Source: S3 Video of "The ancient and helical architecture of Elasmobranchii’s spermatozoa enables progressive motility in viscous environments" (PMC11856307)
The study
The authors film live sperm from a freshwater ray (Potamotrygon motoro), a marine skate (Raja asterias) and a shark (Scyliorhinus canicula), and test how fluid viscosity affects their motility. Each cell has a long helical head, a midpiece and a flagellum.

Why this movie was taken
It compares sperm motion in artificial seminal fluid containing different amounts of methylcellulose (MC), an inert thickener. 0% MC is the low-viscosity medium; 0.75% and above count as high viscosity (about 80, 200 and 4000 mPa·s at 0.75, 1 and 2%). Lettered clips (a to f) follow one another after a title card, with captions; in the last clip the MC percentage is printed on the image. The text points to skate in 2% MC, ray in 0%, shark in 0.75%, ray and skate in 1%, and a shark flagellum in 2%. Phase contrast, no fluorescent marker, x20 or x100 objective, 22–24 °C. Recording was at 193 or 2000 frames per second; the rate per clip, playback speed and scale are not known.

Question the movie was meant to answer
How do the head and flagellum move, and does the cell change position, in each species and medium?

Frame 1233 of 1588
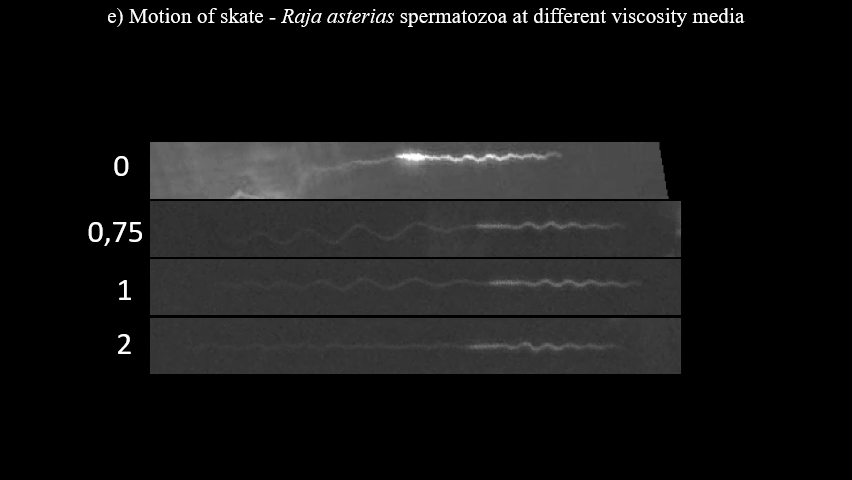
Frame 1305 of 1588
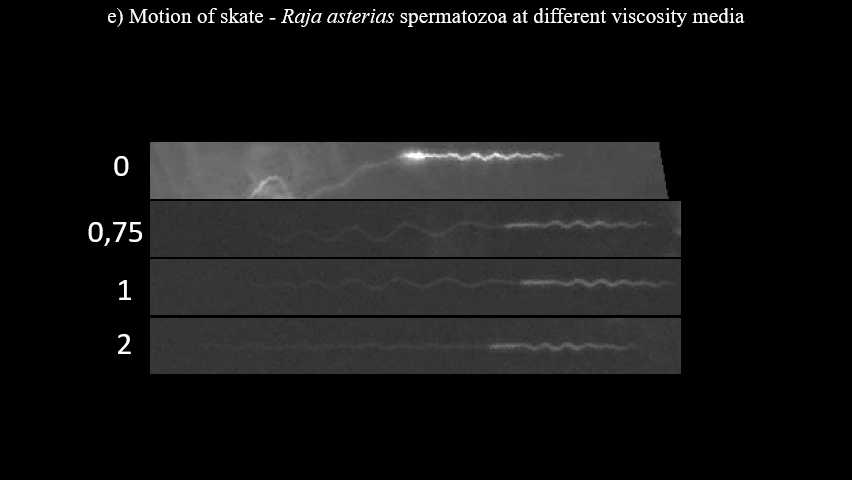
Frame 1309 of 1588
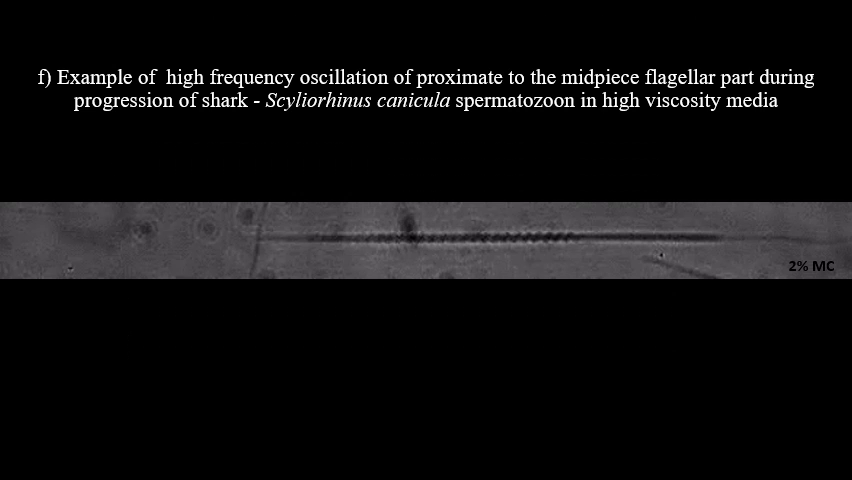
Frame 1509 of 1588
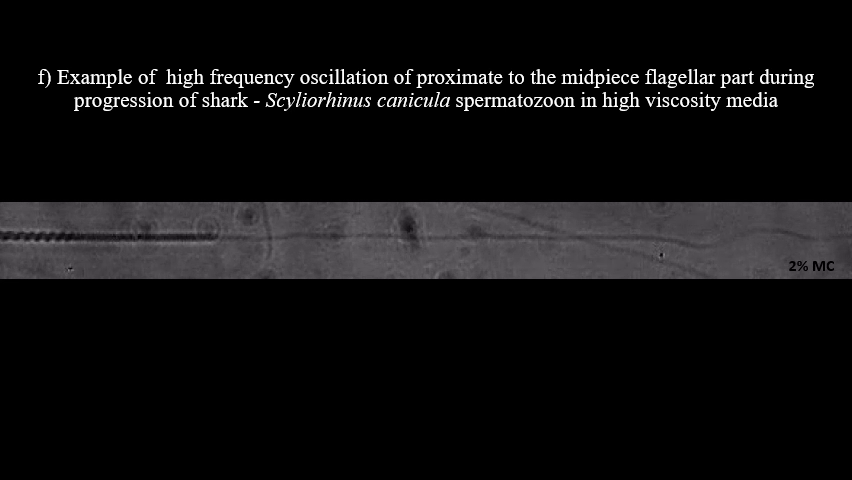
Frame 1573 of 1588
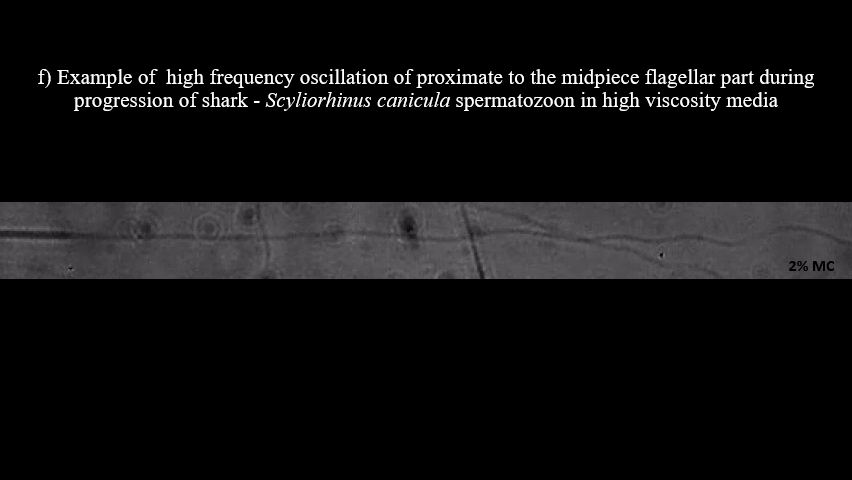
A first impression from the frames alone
One flagellum may carry two rhythms, with the proximal vibration perhaps being the roll of a finely threaded head. Seen: the distal bends are long and nearly fixed in the medium, so they pass the cell slowly, while the flagellum just behind the midpiece is straight, faint or blurred, and this stretch travels with the cell. The caption calls the proximal motion high frequency, but sampled frames do not resolve it. Established knowledge: a regular flagellar beat normally has one frequency along its length. Inference: the shark head's pitch is far finer than the distal wavelength, so a gripping head must roll many times per distal wave. The captioned oscillation could be this roll, seen as wobble of a slightly bent proximal flagellum, and need not be a second dynein-driven beat.

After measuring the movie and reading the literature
Shark sperm tail: slow waves plus faint jitter
In one shark sperm swimming in a thick fluid, the far tail bends stay almost fixed in the fluid while the tail near the cell body is nearly straight with a faint jitter that the clip samples too slowly to time and that shows no sign of following the head's spin.

What could not be tested comes first: the frequency of the proximal motion, and hence its cause, needs the original high-speed recording. Only every third video frame was available, and the published speed implies that the video itself samples this cell at roughly 35-60 frames per second (inference), too slow for a 50 Hz motion.

Clip f shows one shark sperm in 2% methylcellulose. Its distal bends behave much as the first reader said. Three of three tracked bends drift rearward at 1.1-2.8 px per sample while the cell advances about 7.2. The proximal flagellum is nearly straight and faint. Whether it is blurred is undecided, because the width measure could not detect blur of the relevant size.

There is lateral jitter of about 0.33-0.37 px, well above the midpiece (0.086) and a synthetic line (0.033), and coherent over tens of pixels. Three results speak against making much of it. Faint static features in the same video jitter by about 0.30 px, close to the flagellum's 0.31-0.54, though most of these controls are fainter than the flagellum. Jitter continues well past the proximal stretch. And three low-magnification shark cells in clip c show no proximal excess. It is probable but modest, and not specifically proximal.

The roll hypothesis predicts locking to head phase even in undersampled frames. Proximal flagellum showed none in three of three windows, at one, two or three times the roll. The phase reference is sound, since front and rear halves of the head agree (r=0.73-0.74), but the positive controls are weak: midpiece locks above chance, head only before high-pass filtering, and some arbitrary frequencies fit equally well. With 16-30 samples this disfavours roll as the main source without excluding it.

The idea of a gripping screw also conflicts with the paper's group values: about 50 Hz, 18 um/s and a 2.23 um pitch give one sixth of a pitch per turn. This is arithmetic, not a measurement of this cell.

The paper already reports the finding, saying of this clip that the part proximate to the midpiece oscillates at extremely high frequency with almost undetectable amplitude. It plots the slow wave and fast head (Fig 5B, D), and its Methods treat the true beat as wave propagation plus rotation. One helical beat seen from a counter-rotating body could therefore account for slow bends beside a fast head, without two motors; that remains inference. No other movie contains a comparable cell. Low interest.

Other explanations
(1) Proximal jitter is body roll (first reader; about 15%). Test: lock to head phase, which survives aliasing. Proximal flagellum failed in 3 of 3 windows: R2 0.065 vs chance 95% 0.173 (s=10-46, n=30 samples), 0.144 vs 0.246 (s=10-90, n=16), 0.106 vs 0.238 (s=10-170, n=16); harmonics 2 and 3 also below chance limits. Controls: head phase is real (front and rear halves r=0.73-0.74); midpiece locks (0.139 vs 0.099; high-pass 0.134 vs 0.081); head locks detrended (0.244 vs 0.150) but not after high-pass (0.147 vs 0.152). Weakness of the controls: some arbitrary constant frequencies fit as well or better (midpiece 0.48 at 0.040, head 0.27 at 0.070 cycles/sample), so midpiece locking is itself weak, and few samples plus codec noise limit power. Roll is disfavoured as the main source, not excluded.
(2) Jitter mostly compression or grain on a faint line (about 25%). FOR: faint static features jitter 0.30 px; junction values match. AGAINST: coherence over tens of px, higher values at most of s=30-150, and the single depth-matched control at 0.112.
(3) Two independent motor-driven rhythms (about 5%): untested.
(4) Proximal flagellum only out of focus: not excluded; width is similar along the tail, but that measure is insensitive.
Gripping-screw premise: the paper's own values (18 um/s, about 50 Hz, pitch 2.23 um) give 0.36 um per turn, about one sixth of a pitch, so speed over pitch (about 8 Hz) would not predict roll. This is arithmetic on group values, not measured in this cell.

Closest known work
PMC11856307 (source; the only paper opened): same clip, same statement of high-frequency proximal oscillation, same slow wave and fast head spin. Left over: whether the proximal motion follows head roll (a weak negative in one cell) and the slip-per-turn arithmetic. Seen only as search abstracts, not opened: PMC10729817 (human sperm head rotation linked to a helical beat; no threaded head), PMC11809349 (simulated sperm rotation), PMC5680276 (two harmonics on one tethered human flagellum). Work on dual-helix propulsion in ray sperm is recalled from memory; searches did not return it.

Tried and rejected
Reopening the main movie for all frames (not offered; requests snap to kept frames). Width as a proxy for vibration: no broadening, but too insensitive to count. SVD and 2D spectrum: no single frequency or direction. Head-phase jitter to infer true roll: jitter is real but shows no clear discrete steps, so no rate claimed. The path trace was captured by a second cell before about frame 1465; flagellar statistics use later frames (s=10-46 lock test from frame 1423). The lock test first returned no usable samples, then failed on missing values, and was rerun.

